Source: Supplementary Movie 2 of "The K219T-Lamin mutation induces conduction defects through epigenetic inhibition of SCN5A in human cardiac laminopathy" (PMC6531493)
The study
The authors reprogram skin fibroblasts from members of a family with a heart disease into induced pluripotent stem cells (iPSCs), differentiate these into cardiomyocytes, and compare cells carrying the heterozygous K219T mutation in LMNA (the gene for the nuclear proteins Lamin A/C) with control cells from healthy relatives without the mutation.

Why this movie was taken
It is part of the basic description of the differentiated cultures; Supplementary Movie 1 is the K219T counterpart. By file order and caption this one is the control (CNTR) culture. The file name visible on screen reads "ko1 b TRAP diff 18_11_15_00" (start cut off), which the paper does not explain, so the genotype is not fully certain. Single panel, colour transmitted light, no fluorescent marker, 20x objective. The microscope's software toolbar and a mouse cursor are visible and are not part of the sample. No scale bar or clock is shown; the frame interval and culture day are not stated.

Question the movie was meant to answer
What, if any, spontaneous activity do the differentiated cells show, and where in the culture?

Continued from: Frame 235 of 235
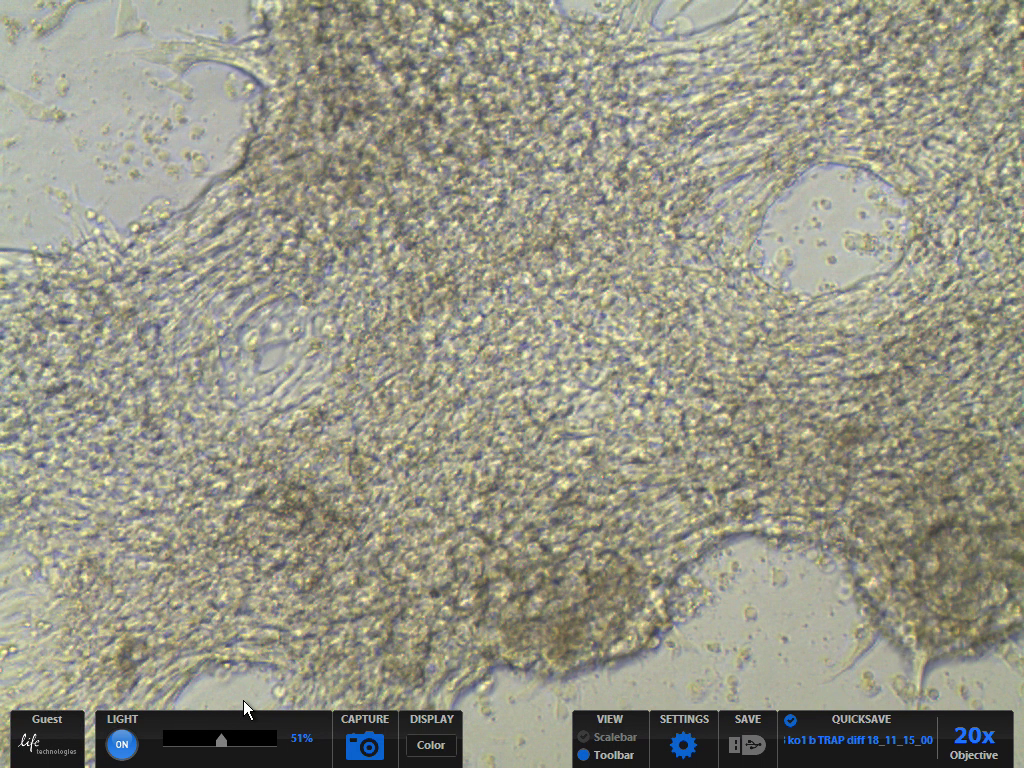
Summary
The culture is a connected, multilayered sheet of iPSC-derived cells, probably cardiomyocytes mixed with non-muscle cells, that beats regularly. Six contractions begin near frames 15, 55, 95, 137, 178 and 216, 38 to 42 frames apart. Each builds over about 15 frames to a peak (near frames 29, 71, 111, 151, 191 and 231), relaxes over about 10, and is followed by about 16 frames of rest; the movie stops as the sixth starts to relax. The tissue returns almost exactly to its resting positions, while loose bodies in the gaps stay put.

Every beat starts in the outer flank, the tissue beyond the thin patch and below the upper-left gap. It shortens first and drags the patch outward. Within a few frames the rest of the sheet contracts, the centre shrinks by about 5 to 6% in area, and the margin is pulled back inward. The rim of the lower gap and the mound beside it move almost as far as the upper-left margin, and the round opening is pulled wider.

Spontaneous depolarisation, calcium-triggered myosin shortening and spread through gap junctions would explain this, with elastic cells and attachments helping recoil; none of these is visible directly. The inward position is contraction and the outward position rest. The flat cells of the patch and the aligned cells beside it are probably passive.

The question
The movie answers it well for movement. The differentiated cells contract spontaneously and regularly; no stimulation is described. Activity reaches essentially the whole sheet in view, strongest at the upper-left margin, the centre and the tissue around the lower gap, and each beat is first seen in the outer flank. Displacement cannot fully separate active cells from dragged ones, but local shrinkage in the flank, the centre and the mound beside the lower gap points to muscle there, and lengthening of the aligned cells points to passive stretch. The first site to shorten is not necessarily the pacemaker, which may lie outside the field.

The caption calls these control cells, though the file name on screen does not confirm it. The K219T movie also shows repeated movement, about every 23 frames, but without frame intervals or culture days the two rates cannot be compared, and the movie is no test of the lamin mutation.

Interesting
First, the outer flank leads all six beats, by about 2 frames over the mound and the dense tissue and about 3 to 6 over the centre. Excitation may enter from that side. In other iPSC-cardiomyocyte sheets, however, contraction can start at several sites although excitation travels one way (PMC7511828), so excitation-contraction delay could differ between regions. I am confident of the order and unsure of the cause. Voltage imaging with myosin blocked by blebbistatin, compared with motion in the same field, would separate them.

Second, the flank's shortening fades within about 7 frames, when the centre is still building. Its cells may have a brief contraction, or the stronger centre may stretch them while they are still active. My confidence is moderate in the sequence and low in the cause. Local calcium imaging would show whether calcium is still high in the flank as it lengthens.

Third, the thin patch is squeezed at the start of each beat and opens as tension rises. This fits compliant, non-muscle cells pulled first one way and then another. The strain is only about 1 to 2%, and focus may exaggerate it, so my confidence is moderate. Troponin staining of the same field, with focus tracked, would test it.

